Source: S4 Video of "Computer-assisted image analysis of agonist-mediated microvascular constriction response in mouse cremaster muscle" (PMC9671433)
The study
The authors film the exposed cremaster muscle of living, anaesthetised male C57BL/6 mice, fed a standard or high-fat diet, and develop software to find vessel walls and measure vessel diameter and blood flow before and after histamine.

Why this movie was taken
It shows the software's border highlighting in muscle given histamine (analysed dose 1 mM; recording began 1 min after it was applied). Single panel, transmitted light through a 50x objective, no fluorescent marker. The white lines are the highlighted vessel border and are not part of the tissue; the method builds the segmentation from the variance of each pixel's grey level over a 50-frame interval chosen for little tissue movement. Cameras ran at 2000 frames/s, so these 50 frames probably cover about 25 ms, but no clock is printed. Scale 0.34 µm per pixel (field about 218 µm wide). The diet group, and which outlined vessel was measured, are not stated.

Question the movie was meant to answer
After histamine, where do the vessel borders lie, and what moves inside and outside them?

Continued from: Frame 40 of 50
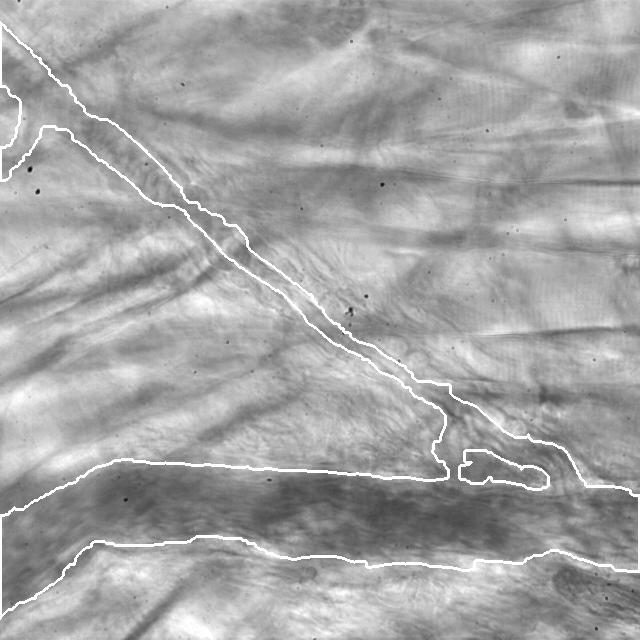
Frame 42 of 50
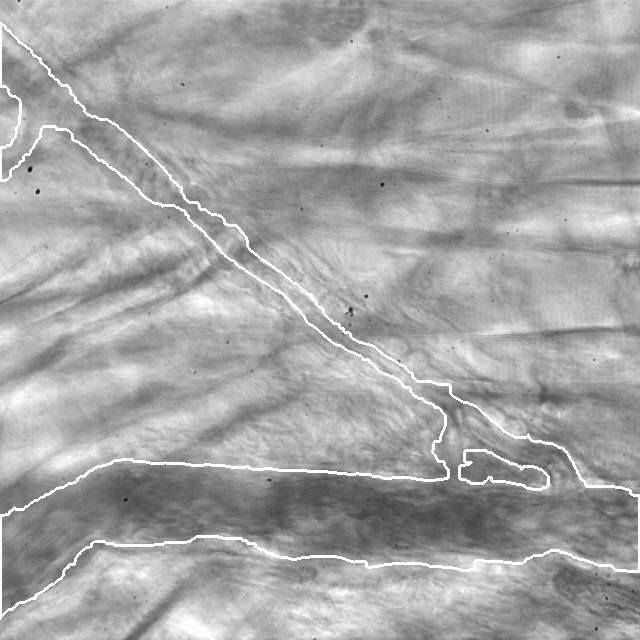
Red cells in the broad vessel keep flowing toward the bend, about 4–6 µm over this roughly 1 ms, at a speed that has not visibly changed. The dark region's boundary shifts by only a micrometre or two, as paler, streaked blood crosses it. Inside the region, pale, probably plasma-rich patches give way to finer lengthwise streaks.

At the slender vessel's mouth, oblique streaks gather into a short dark streak near the earlier fork, as slowing red cells bunch at the entrance, perhaps above a fixed fold or wall cell. Around the island's far end, upright streaks give way to a darker, smoother band as different red cells round the turn into the branch.

In the narrow stretch, the plasma-rich gap advances another 4–5 µm. The muscle and walls show no clear movement.

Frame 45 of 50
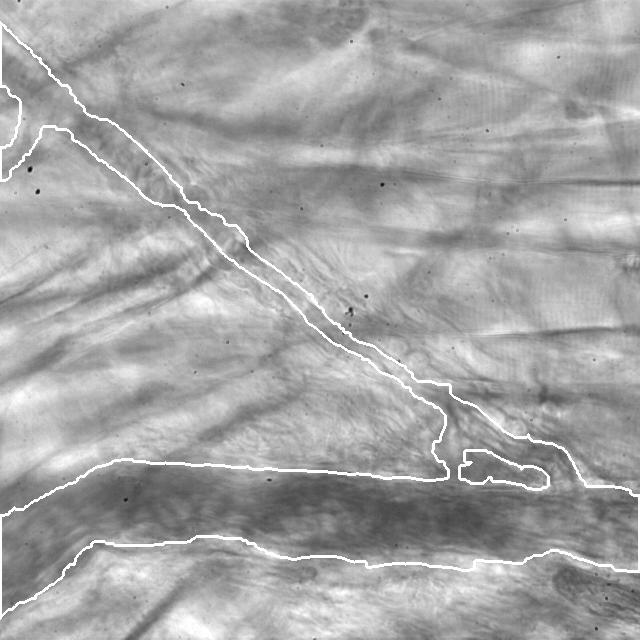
Red cells keep passing through the broad vessel toward the bend, about 7–9 µm over this roughly 1.5 ms. The dark region's boundary wavers by a micrometre or two as paler blood with long, fine streaks crosses it, and its far edge softens in place, so the shading remains mostly fixed.

At the slender vessel's mouth, the short dark streak gives way to a pale, rounded profile, then a dark oblique streak returns almost where it was. The pale profile is a plasma-rich gap moving up to the narrow stretch, and the returning streak is the next group of red cells reaching the same place, perhaps over a fixed fold.

Behind it, a long dark band of red cells draws up beside the island toward the mouth. In the slow side channel, blood keeps moving away from the mouth at about 1.5 mm/s. The muscle and vessel walls show no clear movement.

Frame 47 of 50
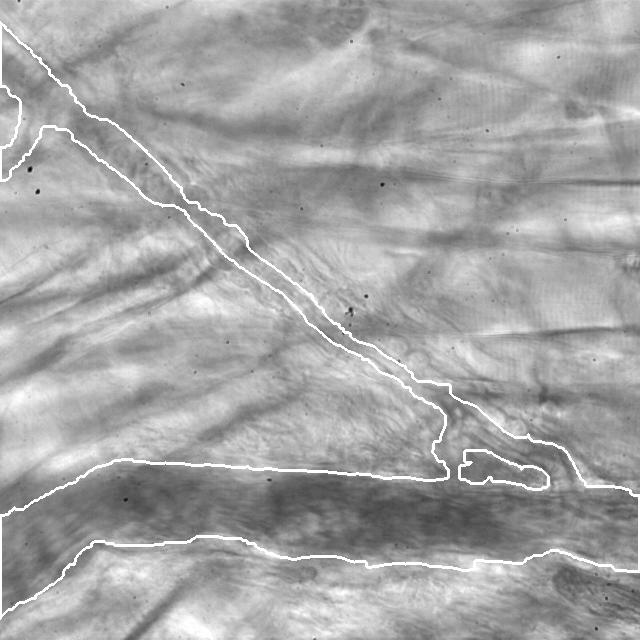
Red cells keep passing through the broad vessel toward the bend, about 5–6 µm over this roughly 1 ms. The dark region's boundary near the junction changes by only a few micrometres at most, and its far edge sharpens almost in place. Cells flowing faster in midstream should bow a travelling front, so the straight, crosswise far edge fits fixed shading, though video compression may exaggerate it.

At the slender vessel's mouth, the oblique streak gives way to a small fork again, with a pale spot beside it, as a plasma-rich gap and red cells reach the parting between the narrow stretch and the slow side channel. Curved bands around the island's far end loosen, then merge into a darker, smoother band as different red cells round the turn into the branch.

Farther up, the pale, rimmed patch dims in place as cells cross it. The muscle and vessel walls show no clear movement.

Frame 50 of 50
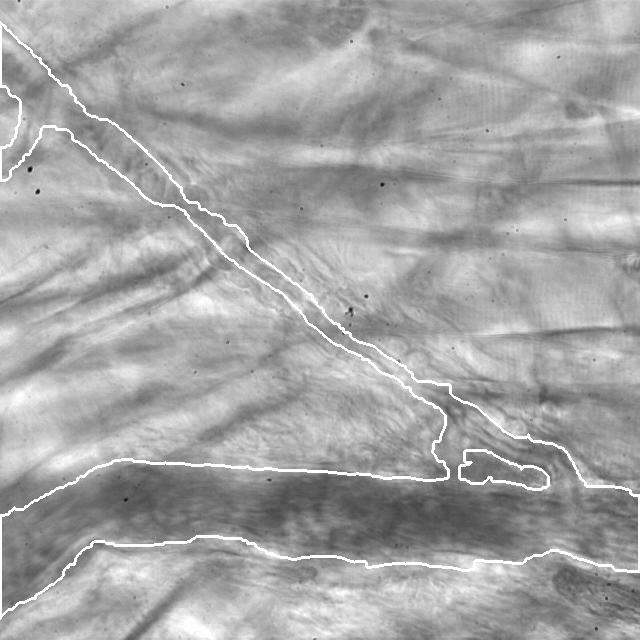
Red cells keep leaving the broad lumen around the island's far end. Over this last 1.5 ms or so, a dark strand of cells in the broad vessel bends almost at right angles into the opening, then runs along the outer wall toward the slender vessel, while the rest of the blood goes on toward the bend. The streaks reaching into the broad lumen are therefore cells on their way out, not blood entering.

The dark region's boundaries waver without travelling. At the slender vessel's mouth, the small fork blurs and returns as cells part there, and in the narrow stretch the plasma-rich gap has moved on by another 5–6 µm.

Across the movie, blood flows steadily from the broad vessel into the slender one, as in a dividing arteriole, while muscle striations and perivascular profiles stay put. The border marks mainly the perfused lumen of these two vessels and leaves out fine capillaries that also carry blood. No wall movement occurs; histamine's effect on diameter shows only by comparison with the untreated field, where both vessels are wider. Leakage remains unmeasured.

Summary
Cremaster muscle is fed by vessels whose endothelium and wall cells set blood delivery. Here a broad vessel, about 30 µm across, feeds a slender branch that narrows to roughly 5–6 µm. Over about 25 ms (assuming 0.5 ms per frame), red cells flowed steadily toward the broad vessel's bend at about 4–6 mm/s, and some turned almost at right angles into the branch at the island's far end. Flow divides, so this is an arteriolar junction.

In the branch, red cells and plasma gaps slowed to 2–3 mm/s at its mouth, sped up in the narrow stretch and slowed to about 2 mm/s where it widens again. One plasma-rich gap moved nearly 70 µm between frames 22 and 50. The dark region in the broad vessel stayed put while cells streamed through it, so it is mostly fixed shading.

Walls and muscle did not move. In the paper's film of the same field without histamine, the branch's blood column was about 25 µm wide and the broad vessel near the junction about 45 µm. Histamine therefore probably constricted both, as high doses do in mouse gluteus arterioles (PMC6706056). The constriction itself was not filmed here, and leakage was not measured.

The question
The movie answers this well for the two large vessels. The borders run along both sides of the broad and slender vessels, around their junction and around an excluded island. All frames carry the same border, so it reports no wall movement. Inside it, red cells and plasma move toward the bend and into the branch throughout. Outside it, muscle striations and perivascular profiles stay still, but fine capillaries also carry blood, at roughly 0.5–1.5 mm/s, and are missed. Because the method detects changing grey levels, the border marks the perfused lumen, not the outer wall. The island changes hardly more than muscle, so it is probably tissue in the angle of the junction.

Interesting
1. Beside the island's near end, a slow stream, about 1.5 mm/s, leaves the slender vessel's mouth and fades a few micrometres short of the broad lumen, although the border joins the two. It could be a small side branch leaving the focal plane, or a pocket of recirculating blood. Moderately sure it is not a second opening. Test: focus through the junction with fluorescent plasma.

2. A small dark fork at the slender vessel's mouth fades and returns (frames 14, 38, 50) where the streams part. Passing cells move through it, but part of the darkness is fixed, so a wall fold or bulging wall cell may help steer red cells. Low to moderate confidence. Test: label endothelium and smooth muscle, and count cells entering each path.

3. The branch narrows unevenly, with wider pockets between stretches of 5–6 µm, whereas the untreated vessel is nearly uniform. Smooth muscle may contract more strongly in some segments, or folded endothelium may bulge into the lumen. Low to moderate confidence. Test: image smooth-muscle calcium and diameter along the vessel while histamine is applied.

